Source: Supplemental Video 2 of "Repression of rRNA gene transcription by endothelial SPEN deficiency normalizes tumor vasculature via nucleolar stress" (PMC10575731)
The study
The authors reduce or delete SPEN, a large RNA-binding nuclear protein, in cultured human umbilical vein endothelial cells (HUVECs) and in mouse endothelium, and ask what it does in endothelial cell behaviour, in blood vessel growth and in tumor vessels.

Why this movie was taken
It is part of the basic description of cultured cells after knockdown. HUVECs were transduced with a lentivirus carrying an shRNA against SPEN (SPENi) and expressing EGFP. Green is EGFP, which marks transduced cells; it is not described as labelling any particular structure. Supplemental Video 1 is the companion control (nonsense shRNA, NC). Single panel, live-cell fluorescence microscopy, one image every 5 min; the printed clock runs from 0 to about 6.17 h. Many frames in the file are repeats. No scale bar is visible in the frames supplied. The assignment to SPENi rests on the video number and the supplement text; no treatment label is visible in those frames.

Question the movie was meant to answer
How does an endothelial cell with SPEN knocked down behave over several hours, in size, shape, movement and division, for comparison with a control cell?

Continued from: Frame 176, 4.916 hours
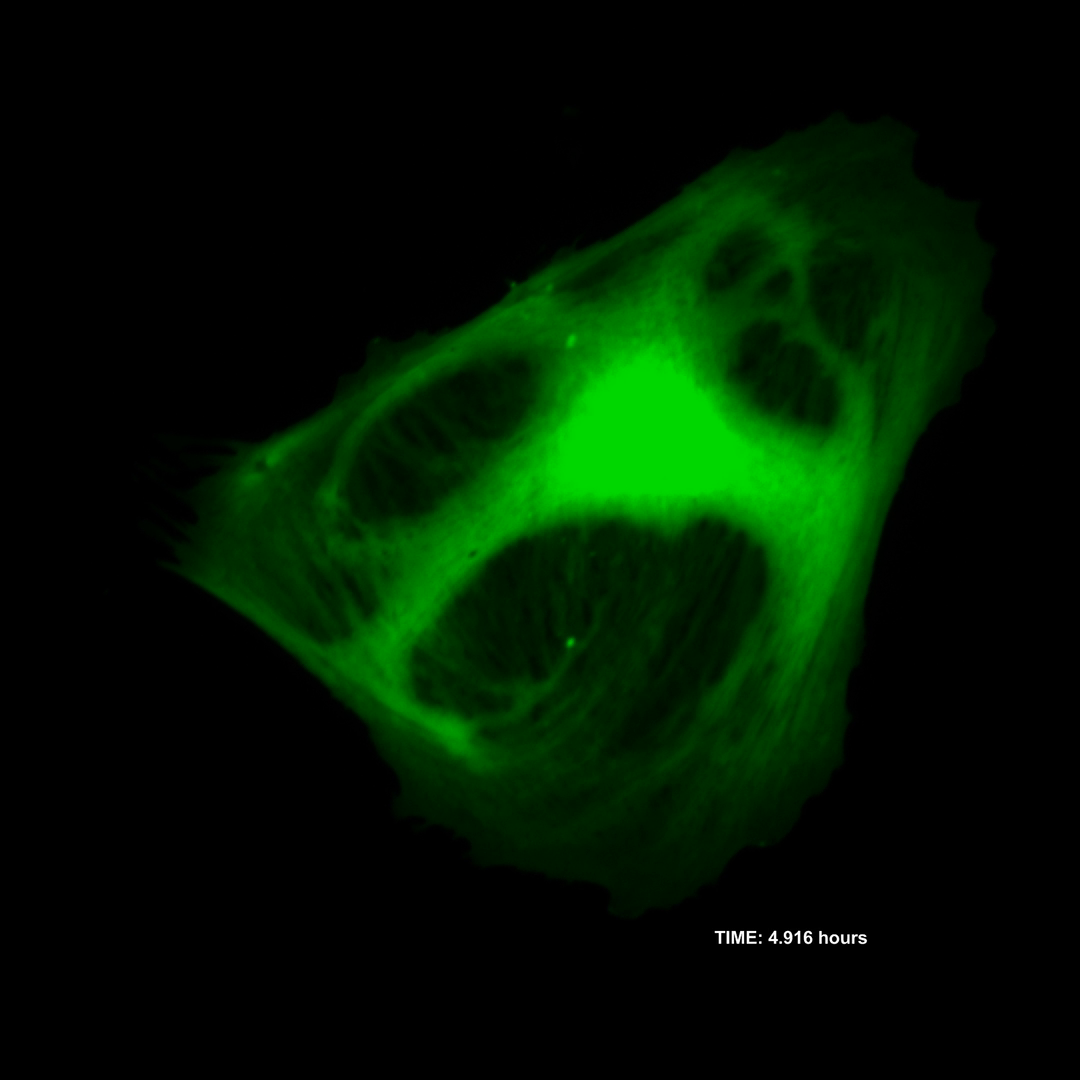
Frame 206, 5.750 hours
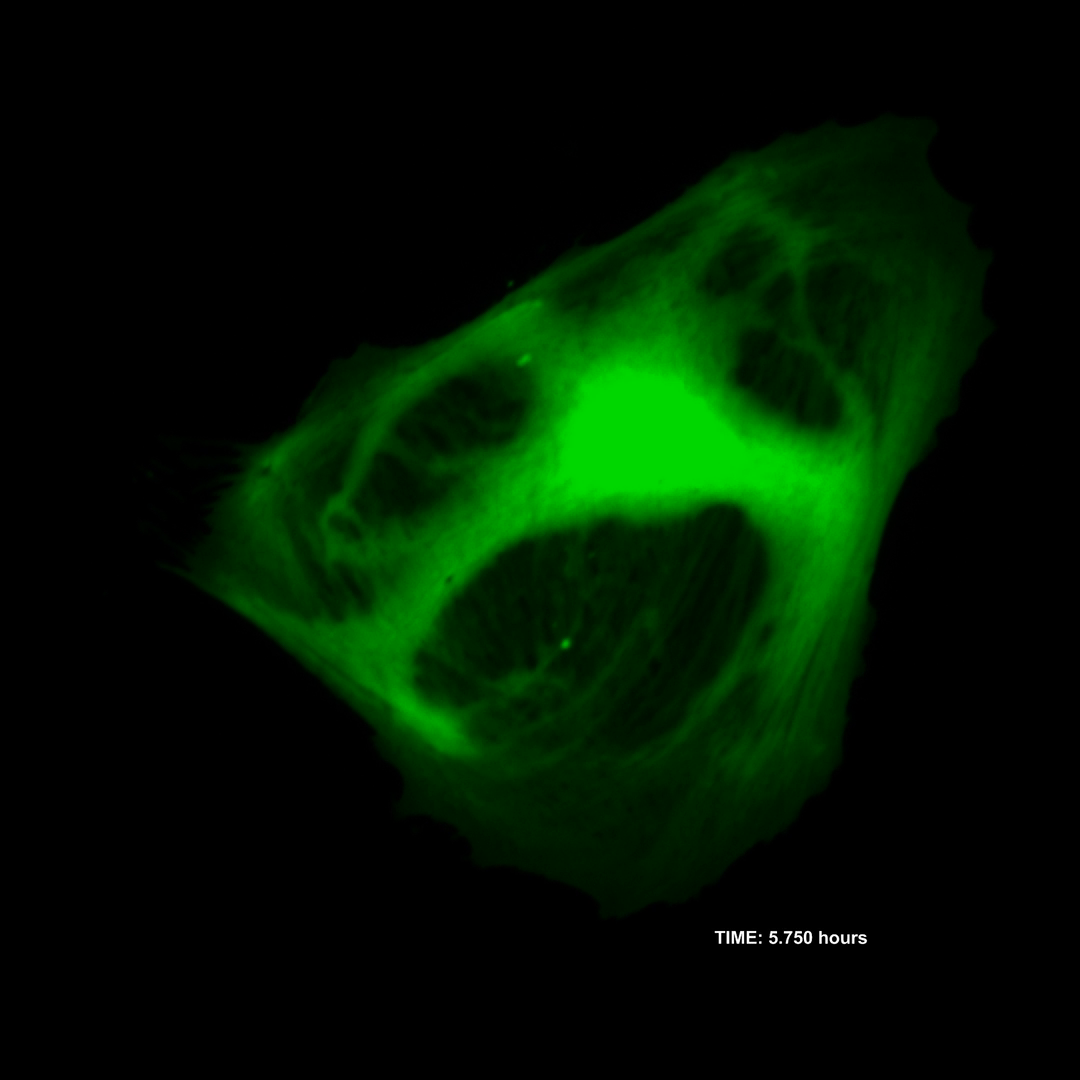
The cell is shifting deep cytoplasm toward its narrow side while remaining anchored and reshaping its edges. The bright body moves toward the narrow end, mainly after about 5.2 hours, and a dark vesicle-sized spot in the arm creeps steadily outward along it. A cytoplasmic bridge also thickens across the pocket near the narrow arm, nearly dividing it. Together these suggest local cytoplasmic flow in the thick regions, perhaps from actomyosin tension, while the punctum in the large thin sheet barely moves. Thick cytoplasm recedes both at the core's upper shoulder and where the large thin sheet widens into its outer border, while it gains along the narrow side of the upper shoulder, so redistribution probably contributes alongside any bleaching.

The flap on the long edge widens as a persistent protrusion. Nearby, the edge draws inward late in the interval, leaving a small speck outside, possibly a membrane remnant. At the far corner, the scallop deepens as the tip sharpens and its upper edge slips back; the narrow tip retracts further between its fibres. Protrusion and retraction thus remain local, without migration or mitotic rounding.

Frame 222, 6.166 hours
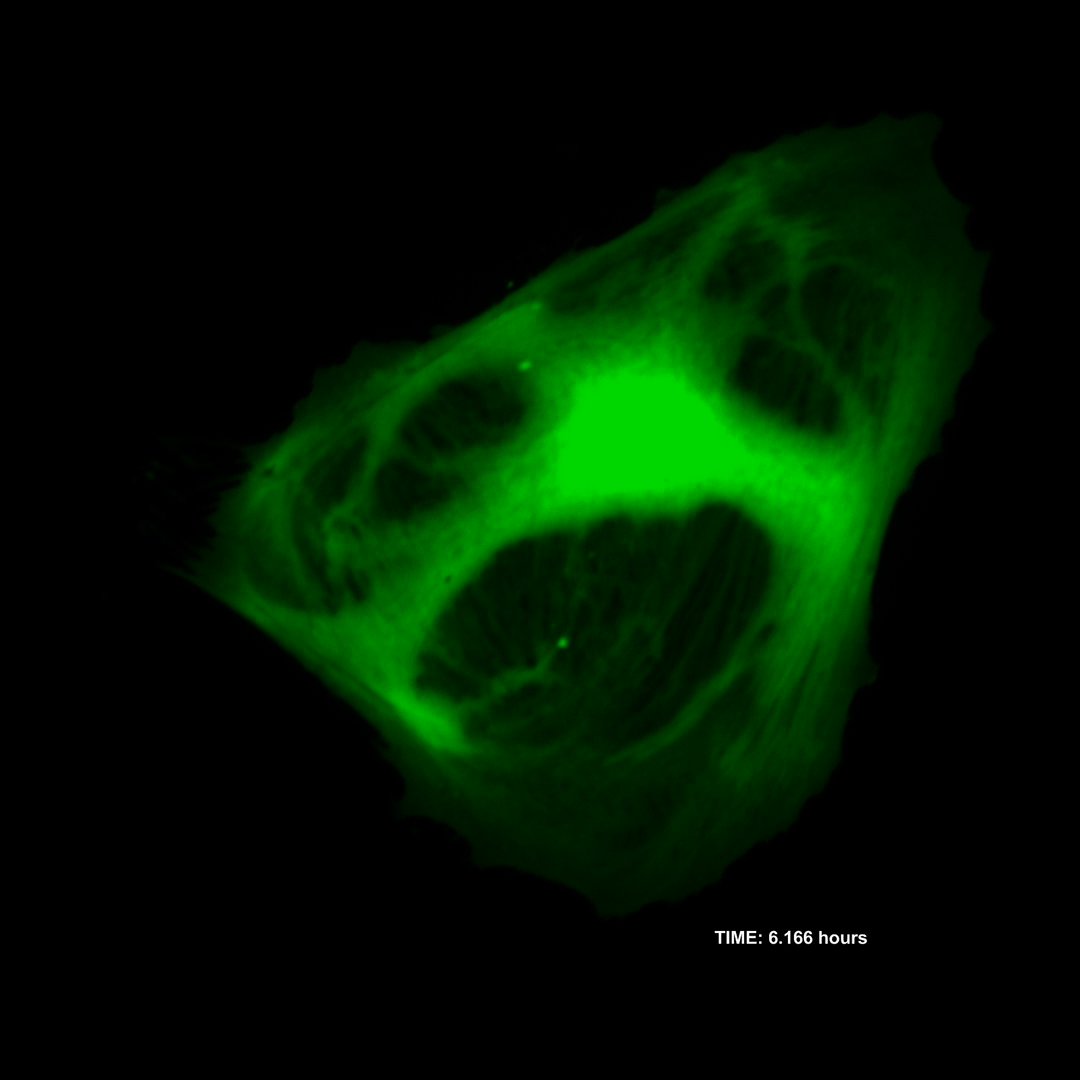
The cell ends the recording still spread and anchored, with its internal flow slowing while its cytoplasm is remodelled locally. In the pocket near the narrow arm, the bridge thickens until it separates two rounded thin areas, and a new thin zone opens on the arm side of the bordering band. Cytoplasm probably gathers into ridges as neighbouring regions flatten, perhaps along actomyosin bundles. The bright body and the dark vesicle-sized spot now barely move, so the flow I inferred earlier was at most intermittent. The saturated core changes little.

The flap on the long edge widens toward the narrow end and becomes more toothed, while a small tooth forms farther along that edge and a small bump appears on the outer flank. These fit brief, local actin-driven protrusions; the narrow tip stays tethered.

Over about six hours, this cell's centre shifts only about 4% of its length toward the broad end, and it neither rounds nor divides. In the companion control movie, both starting cells change shape, move, round up and divide in a similar time. That contrast would fit slower movement and division after knockdown, but one cell against two cannot establish a SPEN effect.

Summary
This spread endothelial cell balances actin-driven protrusion against actomyosin pulling on anchored adhesions; I infer that machinery from shape, because EGFP marks only transduction and, if soluble, thickness. At 0 h the cell has a deep central body, thin striated sheets and taut edges between anchored corners.

By 1.58 h its broad far corner has advanced, cytoplasm has left the narrow arm, and one corner of the narrow tip is notched. Protrusion then switches sites: an outer-flank point forms by 3.25 h and later recedes, while the far corner spreads again and is split by a scallop at 4.92 h. The narrow tip's clefts spread by 3.25 h, and its margin then draws back faster between probable retraction fibres whose ends hold. A persistent flap starts on the nearby edge at about 4.2 h and widens until 6.17 h.

Inside, thin pockets open, merge and divide as cytoplasm is redistributed, although bleaching may help shrink the saturated core. Small advances at the broad end and retraction at the narrow end shift the cell's centre by only about 4% of its length, while its outlined area rises by about 3%.

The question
The movie answers partly. It describes one SPENi-assigned cell: broadly spread, reshaping continually at its edges (0, 3.25 and 6.17 h), making little net movement (0 versus 6.17 h), and neither rounding nor dividing.

The companion control (NC) movie differs clearly. Its two starting cells change shape and shift position; one rounds at about 2.4 h and divides by 3.0 h, the other rounds at about 3.3 h and divides by 3.9 h, and the four daughters respread and move. The SPENi cell fills about six times the image area of either starting control cell. It would be larger by that factor only if both movies share a magnification, which I could not confirm.

The contrast would fit a larger, flatter, less motile and less proliferative cell after knockdown. Senescent endothelial cells in other work are also large and flat (PMC10101749), but nothing here reports senescence. Six hours is far shorter than a HUVEC cycle, about 30 h in one study (PMC9716222), so missing division does not show arrest, and two control divisions so close together may reflect a chosen field. A conclusion needs many cells, a common scale and a measure of remaining SPEN.

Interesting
1. The narrow tip's faster retraction overlaps with lasting flap growth on the adjacent edge (about 4.2 to 6.17 h), whereas an earlier flap there faded while the tip was retracting more slowly (1.58 to 3.25 h). Local tension loss might permit lasting protrusion. Confidence in the sequence is high, in causation low. Test: cut the tip's adhesions by laser, or locally inhibit myosin, while imaging actin and paxillin.

2. Thin pockets crossed by fine striations repeatedly divide and reshape, notably near the narrow arm (4.92 to 6.17 h). Actomyosin bundles may gather cytoplasm into ridges. Confidence is high that they remodel, low about mechanism. Test: image LifeAct and a membrane marker with confocal height maps, with and without blebbistatin, in both SPENi and control cells.

3. The bright body emerging beside the core first creeps outward (to about 4.08 h), then turns toward the narrow end, fastest between 5.2 and 5.7 h, before nearly stopping. A dark spot in the arm also moves toward the narrow end from about 4.1 to 5.7 h, while the punctum in the large thin sheet moves little after 3.25 h. Thick and thin regions may differ in flow or anchoring. Confidence is moderate for the motion, low for identity. Test: label lysosomes and track inert beads, with and without nocodazole.

